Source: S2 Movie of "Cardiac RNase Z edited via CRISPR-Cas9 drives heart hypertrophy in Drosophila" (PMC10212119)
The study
RNase Z is a ubiquitous enzyme that trims the 3' ends of nuclear and mitochondrial pre-tRNAs; variants of its human counterpart, ELAC2, are linked to cardiomyopathy. The authors use tissue-restricted CRISPR-Cas9 in Drosophila to change RNase Z only in heart muscle cells, and examine heart structure and function.

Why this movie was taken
It shows the beating heart of a third-instar larva of genotype tinC-Cas9>RNZ KO (Cas9 from a cardiac-specific enhancer plus three guide RNAs against RNase Z). A separate movie shows the control, which also carries a Cas9-resistant wild-type RNase Z transgene. Imaging is non-invasive, label-free optical coherence microscopy: grey level reports backscattered light, with no fluorescent marker. Single panel, transverse view around segment A7, larva mounted with the dorsal side exposed. The same plane was scanned repeatedly at about 126 frames per second; whether the file keeps every frame or plays in real time is not stated. No clock; the scale bar has no printed length.

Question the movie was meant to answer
How does the heart lumen area change between its most expanded (diastole) and most contracted (systole) states in this larva?

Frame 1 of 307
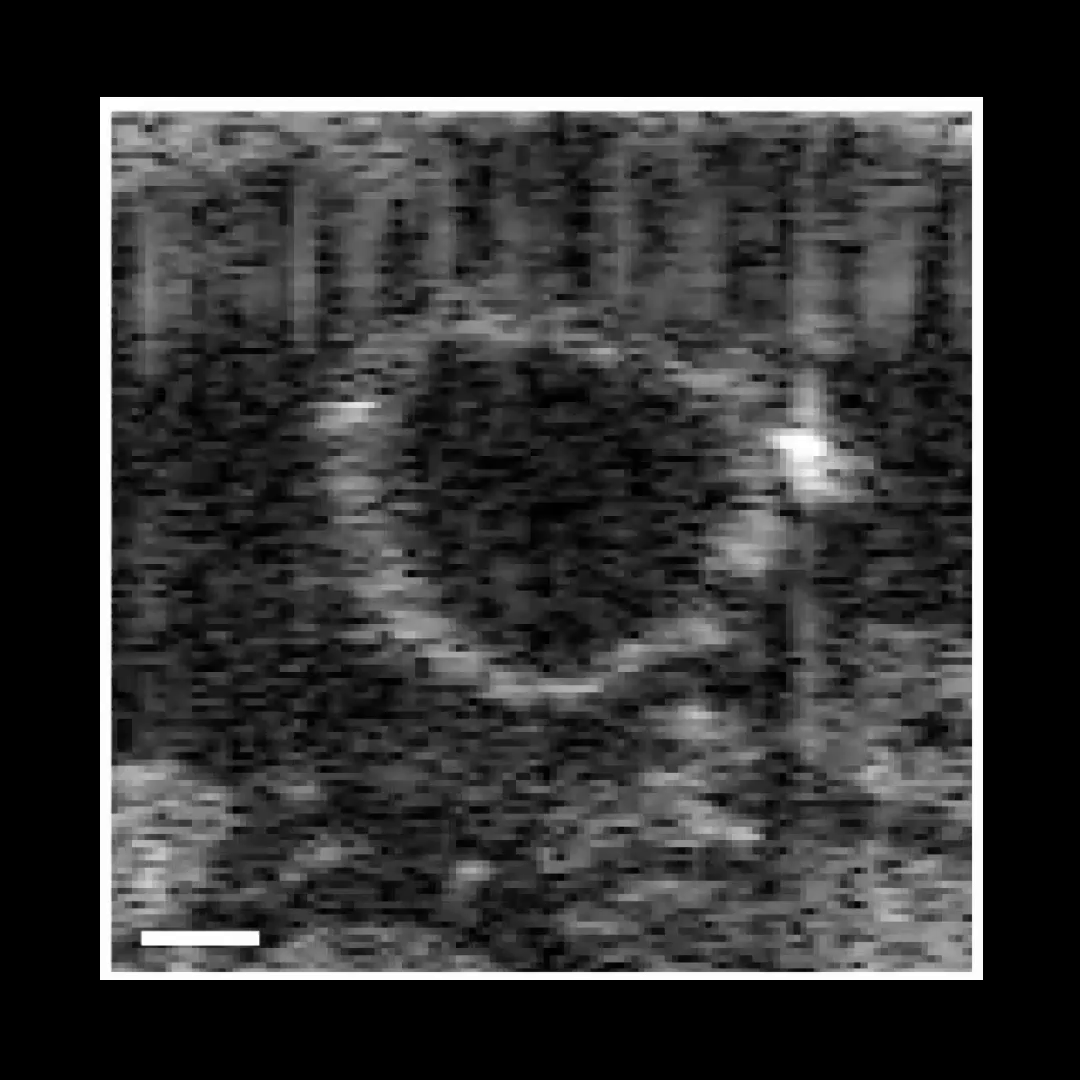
The larval heart is a muscular tube just under the dorsal cuticle, cut crosswise here near its wide posterior chamber. Its thin wall is built from paired cardiomyocytes whose circular myofibrils squeeze the lumen in systole. In diastole the wall is pulled open again by elastic matrix and the alary muscles that suspend it. The beat is myogenic, driven by calcium cycling, and pushes hemolymph forward in an open circulation. Both contraction and calcium removal consume ATP. RNase Z matures the tRNAs needed for cytosolic and mitochondrial protein synthesis, so its loss could starve cardiomyocytes of respiratory-chain subunits, of new proteins in general, or both. Comparing lumen area at the two extremes tests whether these cells still shorten and relax effectively.

The wall forms a fairly thick, nearly continuous scattering rim around a rounded, weakly scattering lumen of hemolymph, nearly three scale-bar lengths across. A thick rim would fit cardiomyocytes that are at least partly shortened, but one frame cannot fix the phase of the beat. The strongly scattering body against one flank lies outside the lumen and is probably a tracheal branch or neighbouring tissue. Nor can one frame show whether the chamber is enlarged or its pumping impaired.

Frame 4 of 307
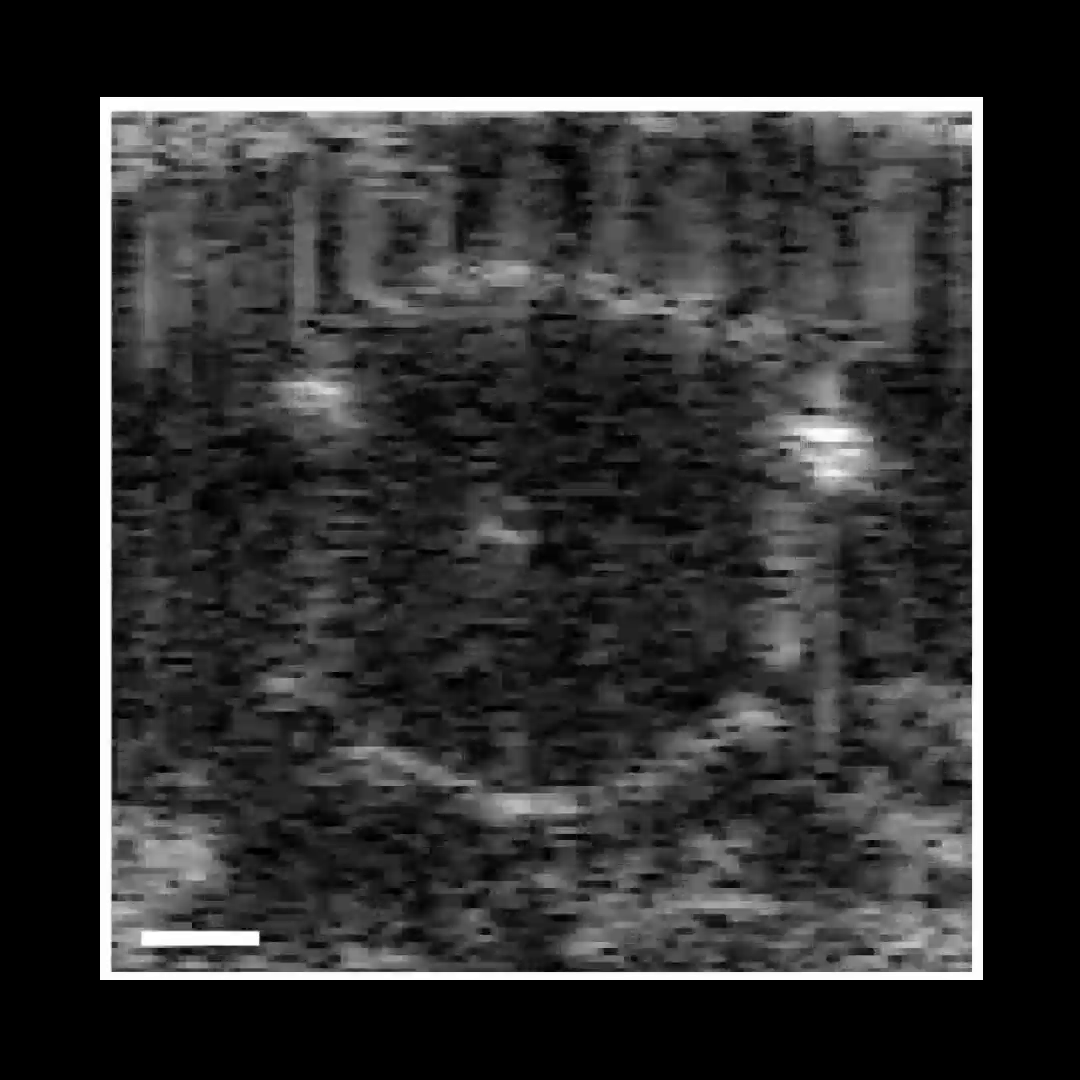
The heart is relaxing and filling: the cardiomyocytes are letting go of tension and the lumen widens steadily in every frame, with its cross-section roughly doubling. Because the chamber only grows from the opening frame, that frame caught a strongly contracted heart, which fits its thick rim.

The ventral wall travels about twice as far as the dorsal wall, probably because the dorsal side lies close to the stiff cuticle while the ventral side faces yielding tissue. The rim also becomes thinner and fainter in places, as expected if cells that were short and thick are being stretched, although side walls parallel to the beam scatter weakly. Underneath, calcium is presumably being pumped back into the sarcoplasmic reticulum, myosin is detaching, and elastic recoil of the matrix and alary muscles is drawing hemolymph in.

A small scatterer now sits within the lumen, possibly a circulating hemocyte. Relaxation is clearly working here, but the diastolic limit and systolic minimum remain unknown.

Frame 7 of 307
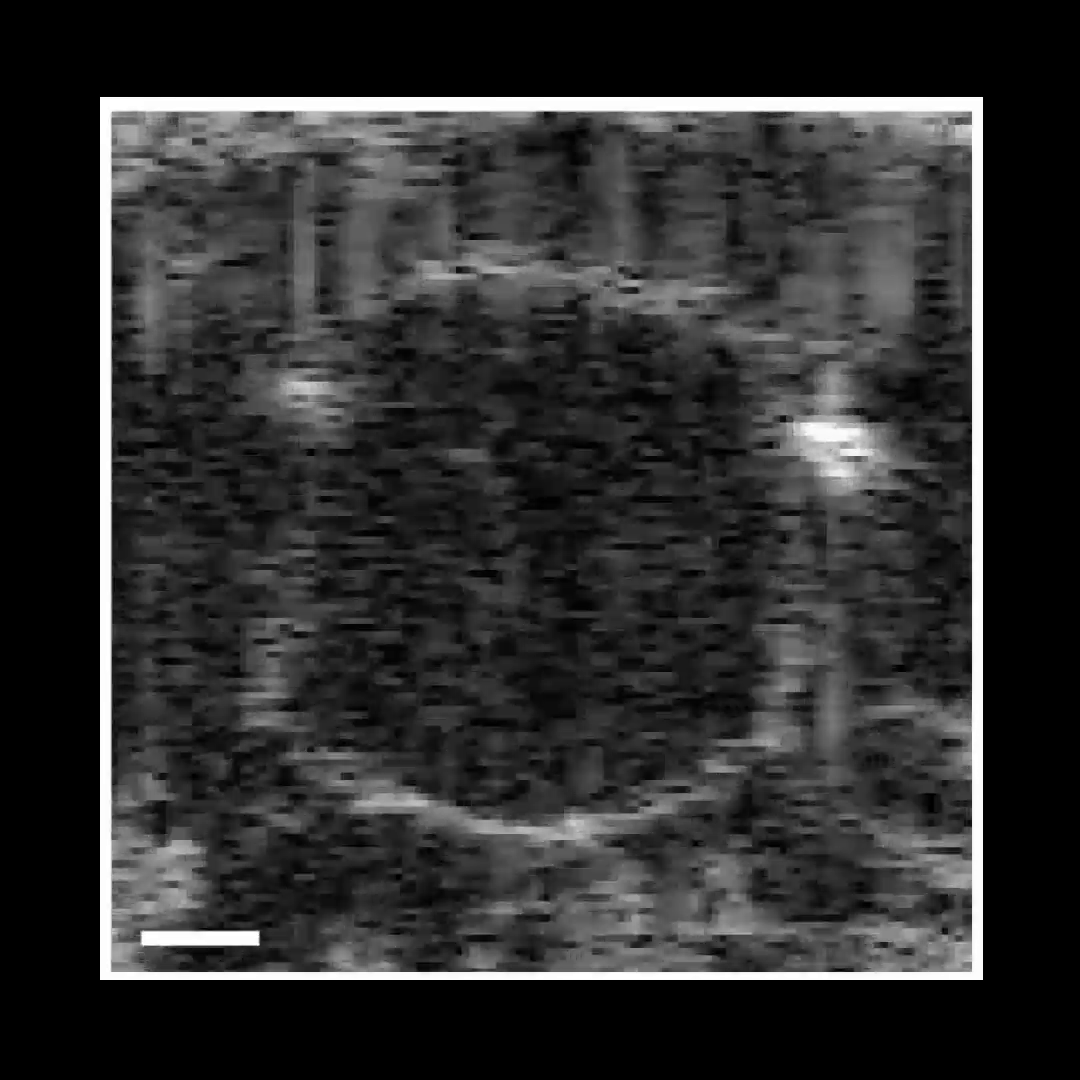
The heart is nearing the end of its relaxation: the lumen is still widening, but by only about a fifth in area over these three frames, after doubling in the preceding three. The ventral wall makes most of its remaining descent in the first step and then creeps, while the dorsal wall barely moves and the ventrolateral flanks spread outward, rounding the chamber to between four and five scale bars across.

Such slowing is expected when most cross-bridges have detached and the outward pull of the alary muscles and matrix comes into balance with passive tension in the stretched cardiomyocytes, though hemolymph inflow could also limit the rate. The ventral rim looks slightly thinner, consistent with further stretch.

The scatterer in the lumen disappears, and only faint spots appear later nearer the dorsal side. Hemolymph flow probably carried a hemocyte out of plane, but speckle could explain the later spots. The chamber is approaching diastole, but without a plateau, its maximum area is not yet fixed.

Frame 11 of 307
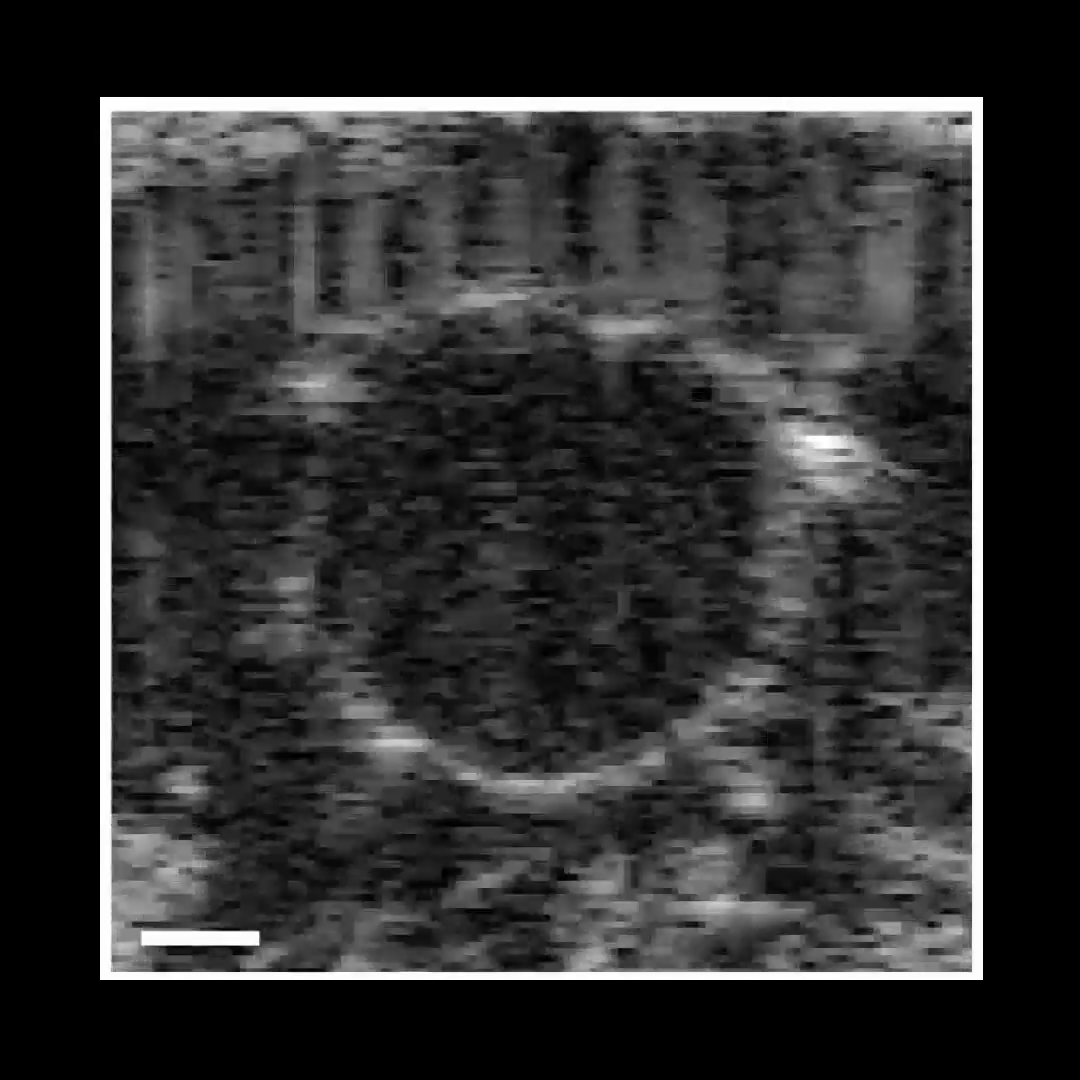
The heart has passed diastole and begun a new contraction. The chamber stays nearly unchanged for the first three frames, about four and a half scale bars from dorsal to ventral wall. That brief plateau supplies the diastolic limit for this beat that the previous note lacked. The wall then turns inward, slightly at first and clearly in the last step, leaving the lumen roughly a quarter smaller in area.

The dorsal wall and ventrolateral flanks move in along with the ventral wall, so circular myofibrils are probably shortening around the whole tube. The slow start followed by faster motion fits a new calcium rise recruiting cross-bridges until active force overcomes the outward pull of the alary muscles and matrix. The ventral rim looks more continuous and one flank thicker, consistent with cardiomyocytes shortening, though wall angle also affects backscatter.

These RNase Z-targeted cells can therefore still start a coordinated squeeze in this plane; its depth awaits systole.

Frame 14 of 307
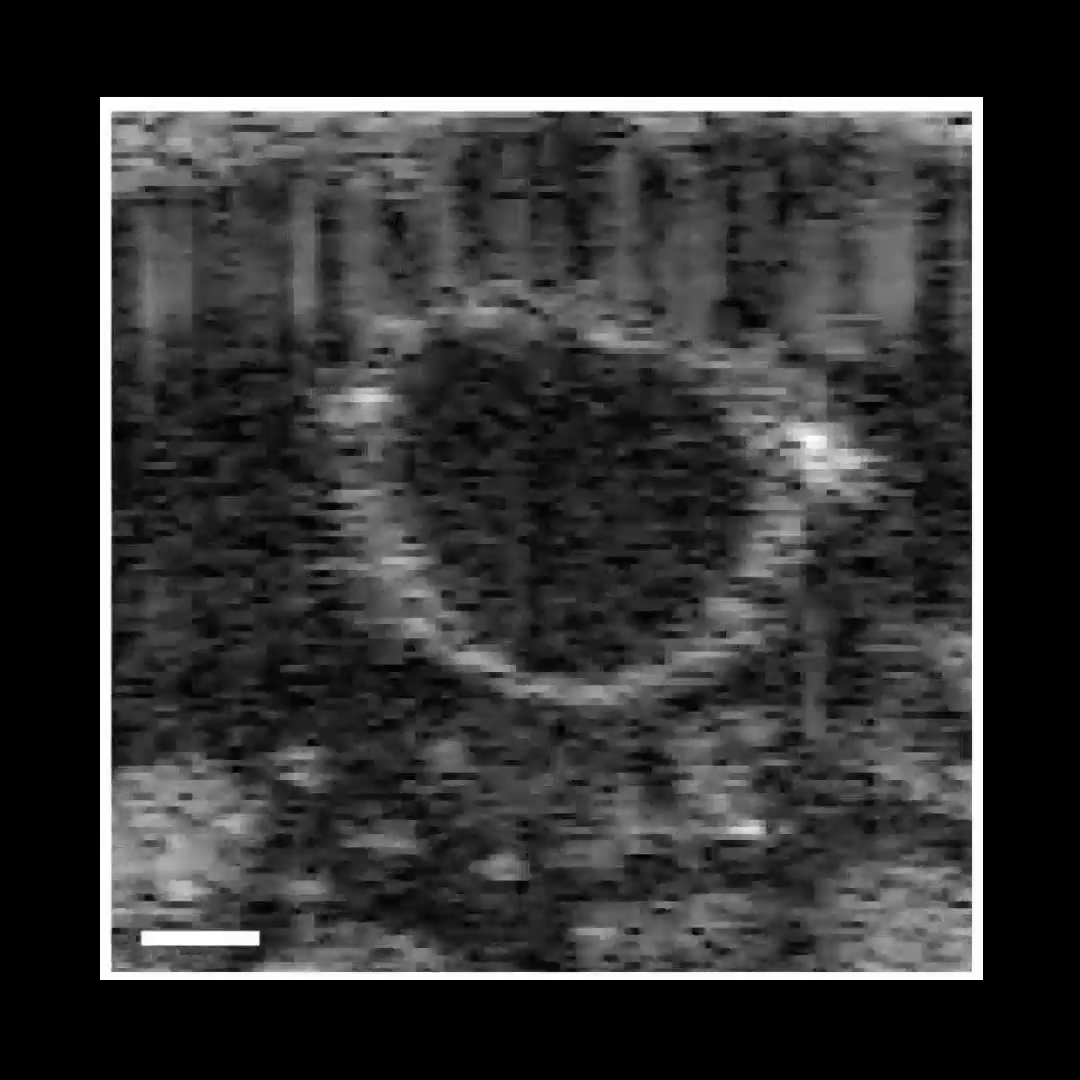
The heart is deep in its squeeze, and the cardiomyocytes have shortened enough to take roughly another two-fifths off the lumen area. Compared with diastole, the chamber has lost rather more than half its area, about 55%. The ventral wall rises fastest in the middle step and slows in the last. That suggests active force is nearing balance with the load from stretched alary muscles, matrix and ejected hemolymph, though systole is not confirmed until the wall stops or reverses.

The rim looks thicker along the ventrolateral flanks, as expected if the cells keep their volume while shortening around the tube. The squeeze is uneven: one flank moves in strongly, while the flank beside the bright body moves little, probably because it is tethered there, although locally weaker contraction is possible. A scatterer below the heart rises with the ventral wall, suggesting that its surrounding tissue is mechanically coupled to the beat. Despite RNase Z targeting, this contraction is substantial.

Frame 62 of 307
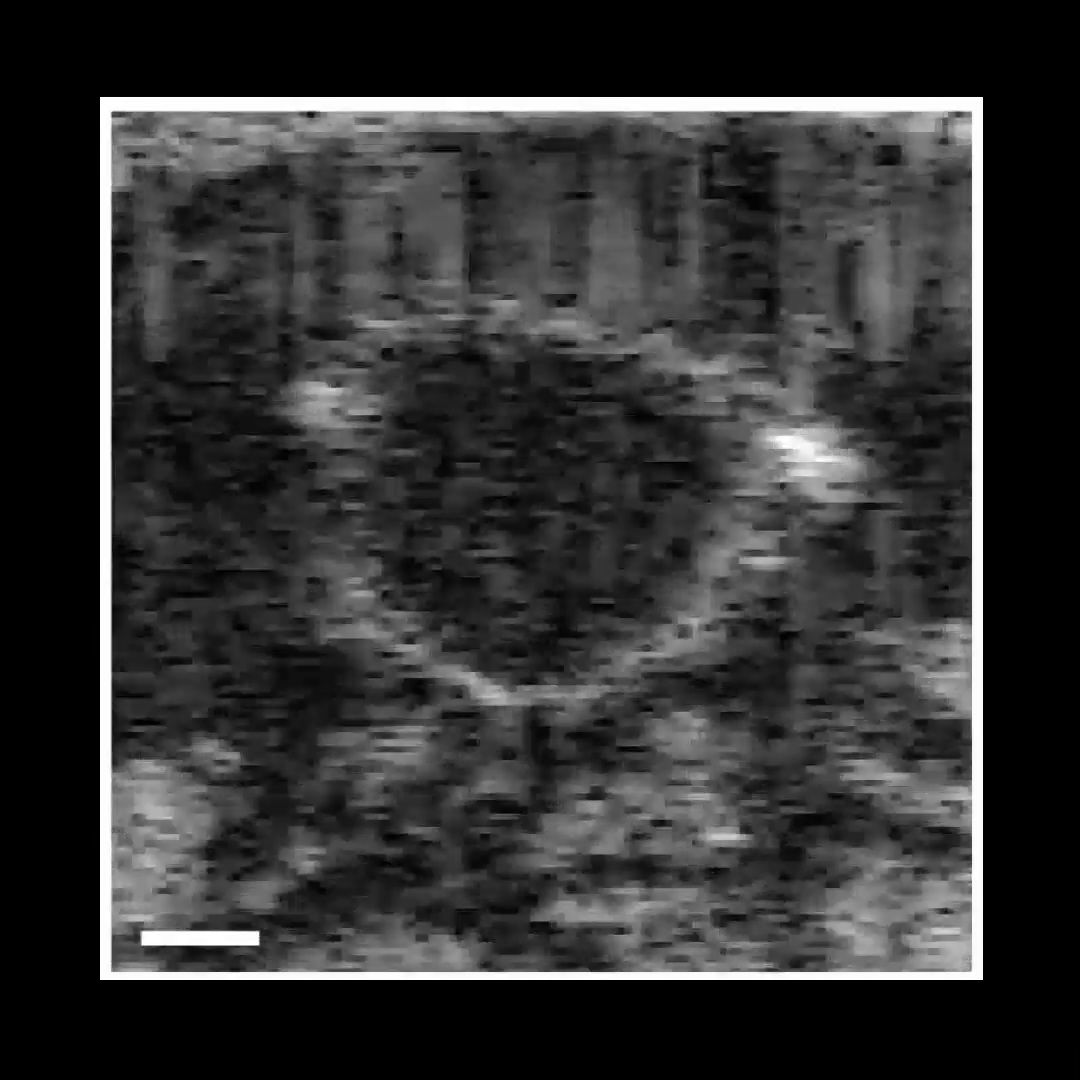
The heart is near the end of another contraction four cycles later, with a lumen close to its size in the earlier squeeze. Completed cycles now show systole, which that squeeze had not clearly reached: the lumen usually shrinks to a little over two-fifths of its diastolic area before the wall reverses and reopens. The rhythm is not perfectly even. In one beat, about halfway through the interval, the squeeze stopped with the lumen still about half its diastolic area; the next diastole was cut short and slightly smaller, and the following systole came after about ten frames instead of the usual twelve to fourteen. The heart then returned to its usual depth. An early pacemaker firing could shorten that diastole, but the shallow squeeze before it is unexplained. Pacemaking, calcium cycling and ATP supply otherwise sustain these beats despite RNase Z targeting, but without the control this cannot show normal function.

Filling is again fast, with most widening completed in about three to four frames, followed by a short plateau and inward motion of the ventral wall and flanks. This supports rapid release of tension and recoil of the matrix and alary muscles.

A scatterer again appears in the lumen late in filling, just after one appears outside a flank. Its return at this phase weakens the single-hemocyte idea: inflow may bring in cells repeatedly, perhaps through an ostium, or moving valve tissue may cross the plane.

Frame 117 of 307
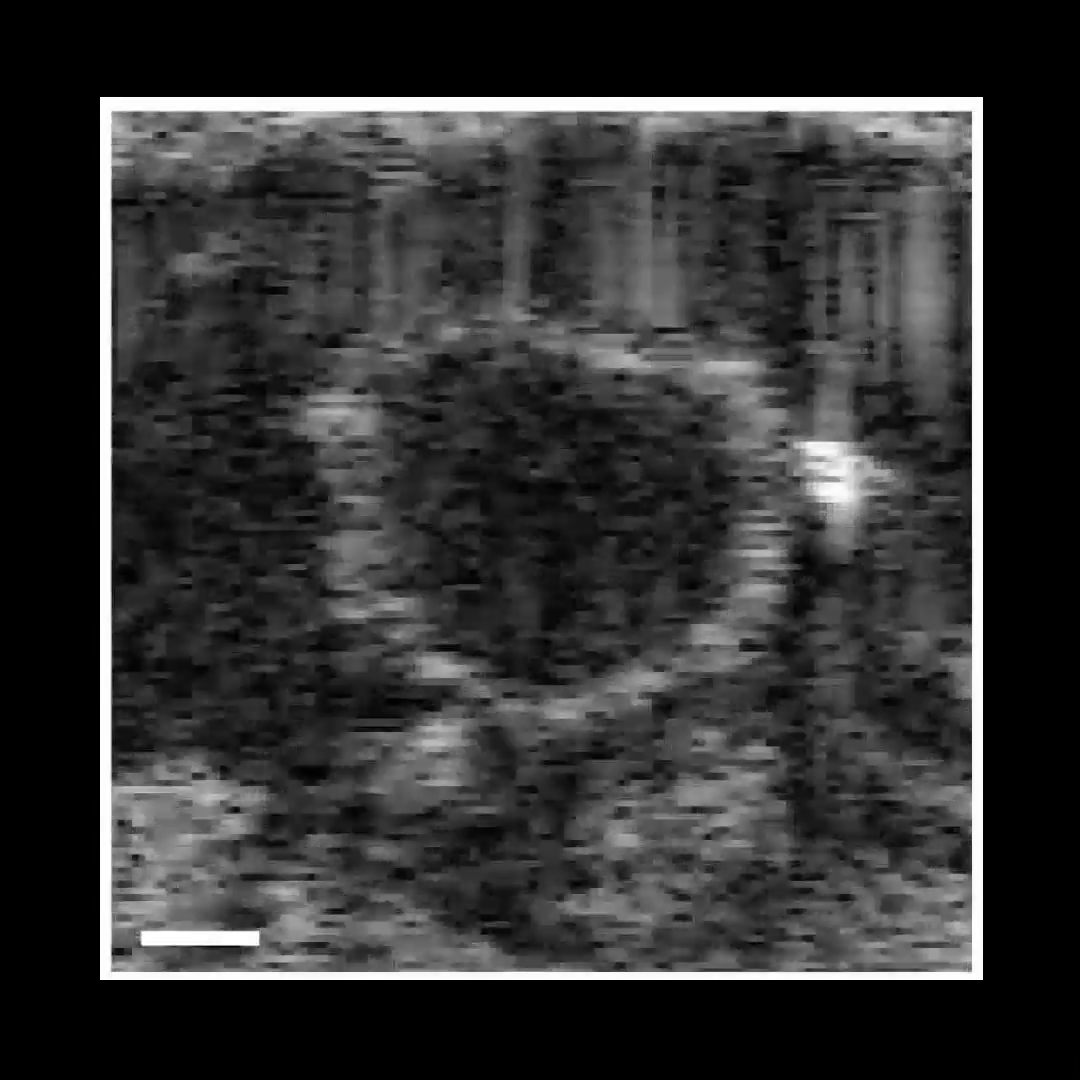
The heart is sustaining its beat: about four cycles on, at twelve to fourteen frames each, the cardiomyocytes still cut the lumen to a little under half its diastolic area or slightly less. The current frame sits at the turning point, where the squeeze has ended and the lumen is just starting to reopen, so the rounder chamber and thicker lateral walls probably reflect phase, not lasting change. Filling remains fast, which argues against progressive failure of relaxation.

Contraction is staged. The ventral wall rises first and then nearly stops, while the flank beside the bright body moves in late and a gap opens between them. This corrects the earlier note: any tether there permits substantial inward motion, perhaps because shortening must first overcome lateral load.

Scatterers again appear in the lumen during filling, and at one diastole they lie near both ventrolateral walls, which could be paired ostial valve tissue. In another beat, however, a diffuse scatterer appears by the ventrolateral wall late in the squeeze and is gone a frame later. Scatter in the lumen is therefore not tied to filling, which favours passing hemocytes or speckle at least as much as valves. Repeatable pumping still does not establish normal function without the control.

